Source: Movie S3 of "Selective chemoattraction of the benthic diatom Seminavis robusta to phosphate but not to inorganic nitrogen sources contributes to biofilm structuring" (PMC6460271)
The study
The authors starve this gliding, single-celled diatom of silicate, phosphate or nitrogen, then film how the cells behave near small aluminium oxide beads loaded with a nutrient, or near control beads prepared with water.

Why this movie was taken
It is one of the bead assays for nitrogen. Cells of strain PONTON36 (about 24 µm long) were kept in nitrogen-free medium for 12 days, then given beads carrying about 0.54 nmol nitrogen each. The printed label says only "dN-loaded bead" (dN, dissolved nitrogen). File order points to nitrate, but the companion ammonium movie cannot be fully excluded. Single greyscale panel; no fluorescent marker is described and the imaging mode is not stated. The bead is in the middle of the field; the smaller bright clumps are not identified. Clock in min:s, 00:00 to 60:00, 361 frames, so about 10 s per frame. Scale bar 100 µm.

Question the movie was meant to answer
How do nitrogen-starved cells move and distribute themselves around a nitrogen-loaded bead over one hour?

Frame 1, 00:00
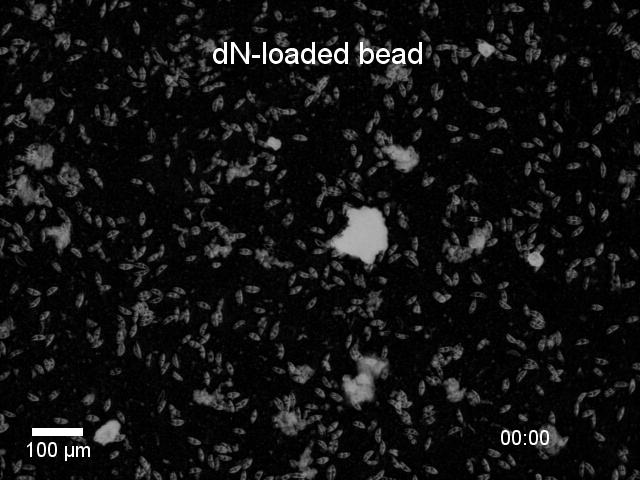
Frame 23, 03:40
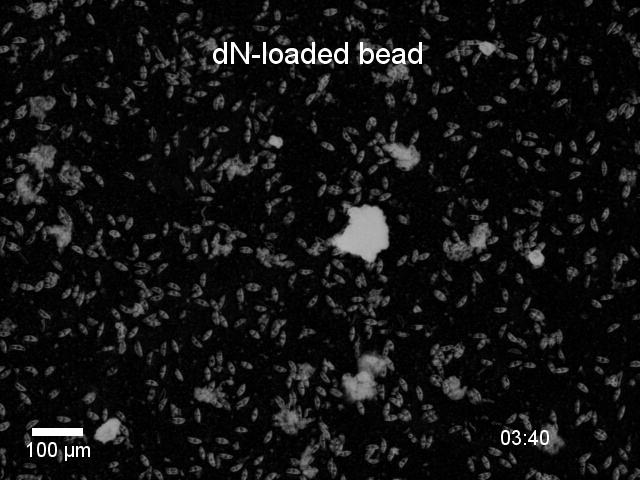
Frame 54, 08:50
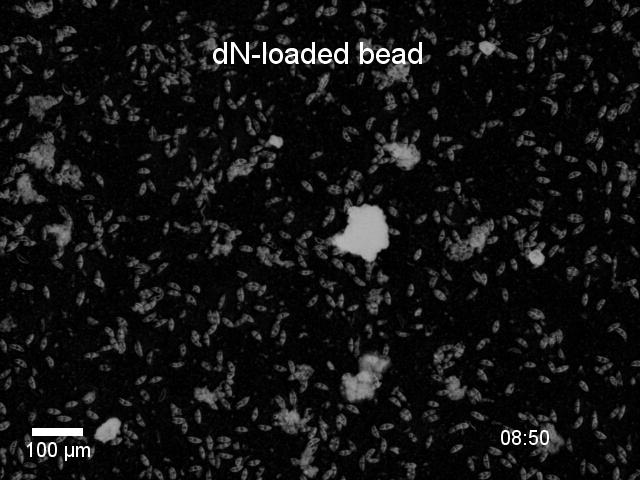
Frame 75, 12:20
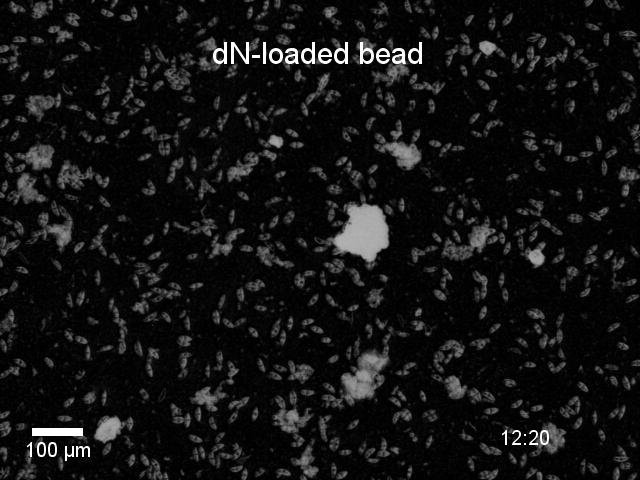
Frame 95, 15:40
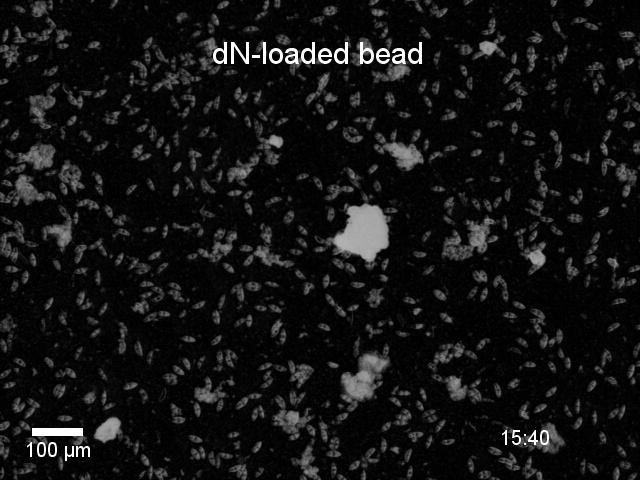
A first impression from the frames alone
The population becomes more mobile, then settles together, independent of distance from the bead. About two thirds of cells keep their place over a minute at first, under half between about 10 and 25 min, and about three quarters by the end. The rise and fall are similar near and far, so the change is shared rather than bead-centred. Possible causes are recovery from handling, acclimation to imaging light, or nitrogen mixing through the well and calming cells. An absent ring therefore does not prove an absent response, because a response in motile fraction would not appear in density counts.

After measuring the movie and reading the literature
Diatom crowds wake and settle together, control included
In a one-hour film of nitrogen-starved gliding diatoms, the share of cells on the move rises and then falls together across the field, and similarly large but differently timed swings occur in the paper's other three films, including one with a nutrient-free bead, so nitrogen is not needed to explain a swing of this size.

The decisive control is missing: nitrogen-starved cells were not filmed with a water bead or without a bead, and there is one movie per condition. So the change described below is measured, but its cause is not.

Gliding diatoms rest and move in turn, so a population can respond by changing how many cells move without changing where they gather. In the nitrate-bead movie the corrected share of cells leaving their place within a minute goes from 0.34 to 0.54 at 20 min and 0.25 at the end. Of 73 tiles, 65 rise and 70 then fall. Shifting tiles in time independently never gives so large a swing in 1,000 trials (0.26 against at most 0.10). The measure recovers known fractions; drift, brightness and focus do not explain it, except perhaps in the first two minutes.

Near and far cells reach half-rise together (difference -0.2 min, -2.8 to 3.7), while the phosphate movie shows a 3.7 min lag. The limits overlap, and the innermost ring peaks about six minutes early, so a weak bead effect is not firmly excluded.

All four movies swing beyond shuffles, each with its own timing. Ammonium: down to 0.12, up to 0.49 after 40 min. Phosphate: down to 0.14, up to 0.65. Nutrient-free bead on phosphate-starved cells: 0.74, 0.46, 0.65. None repeats the rise then fall. Nitrogen is therefore not needed for a swing of this size. Aftermath of handling, or microscope light or temperature, is my best guess (0.5), inferred only; widely different timings count against one simple recovery clock. Nitrate spreading through the well could explain the late fall (0.2), because bulk silicate lowers the motile proportion within an hour in this species (PMC4742965), but cells near ammonium beads wake late instead. Signalling between cells is not excluded.

I withdraw any claim about speed. A narrow estimate looked constant, a wider one was unreliable. Whether cells change only the balance of rest and movement is untested.

The paper does not report this. Figures 1 to 3 and the supplement text were examined. Nitrogen movies were not analysed, and are said to show no response. Fig. 2 identifies the movie as nitrate. What is left as new beside PMC4742965 is the minute-scale course and its presence in a nutrient-free control. The first reader's caution holds: no ring does not exclude a change in motile fraction. But this change cannot be credited to nitrogen. It is mainly a warning about drifting motility in bead assays.

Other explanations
1. Bulk nitrate from about 30 beads per well calms the cells (late fall). FOR: bulk silicate lowers the motile proportion within 1 h in this species (PMC4742965); bulk phosphate lowers speed (source Fig. 3a); main ends near its lowest level. AGAINST: ammonium movie wakes late instead; P-starved control falls by over a third without nutrient; does not explain the rise. Untested directly. About 0.2 for the late fall.
2. Bead-centred nitrogen response. FOR: innermost ring peaks at 15.5 rather than 21-22 min. AGAINST: half-rise difference -0.2 min, 95% -2.8 to 3.7, same test detects phosphate. About 0.07.
3. Drift, focus, brightness, detection. AGAINST: checks, and crops. About 0.02, but the first ~2 min are insecure.
4. Cell-to-cell coupling or an endogenous rhythm. FOR: tiles far apart move together; ammonium movie reawakens within about 10-15 min. AGAINST: no second full cycle, no front resolved (maps noisy); a common outside cue is simpler. About 0.15, not excluded.
5. Exchange of cells with surroundings. AGAINST: sampled counts in main only 463-515 while the moved fraction rises by over half and then halves. About 0.03.

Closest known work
Nearest: PMC4742965 (opened in passages). Same species and group; motile versus still cells scored from two photographs 15 s apart (n>300); motile proportion rises as silicate is depleted and drops within 1 h of adding silicate; continuous light used 'to avoid interference of light-dark alterations on cell motility'. Same: population-wide shift in motile fraction within an hour. Left as new: minute-scale course, field-wide swings with different timing in four bead movies including a nutrient-free control.
PMC6331598 (opened in passages): S. robusta choice behaviour; no motile-fraction course in passages read.
PMC10547550 (opened in passages): trail and pushing coupling between diatoms, contact range only.
PMC10864569 (opened in passages): motility in a light gradient, strong cell-to-cell variation.
PMC11962607 (opened, only one irrelevant passage returned): cannot be judged.
PMC12216474 (abstract only): high light drives downward migration.
Nine searches gave no paper on synchronous waxing and waning of gliding; only open-licence papers were searchable.

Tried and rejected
First mask removed every persistently bright spot and so deleted long-resting cells, overstating movement; replaced by masking large clumps only. Claim of nearly constant gliding speed withdrawn: range-limited estimate failed against a wider one that was noisy and partly negative. Waking and settling rates (settling per mover 0.178 -> 0.059 -> 0.159, waking per rester 0.078 -> 0.096 -> 0.059) are crude, use no chance correction and depend on the mover count; not used as evidence of mechanism. Tile half-rise maps too noisy to show or exclude a travelling front. Full linked tracks not made: cell spacing is close to a 10-s step. Raw frame difference agrees in time course. Cells in clumps, and under title or clock, excluded.

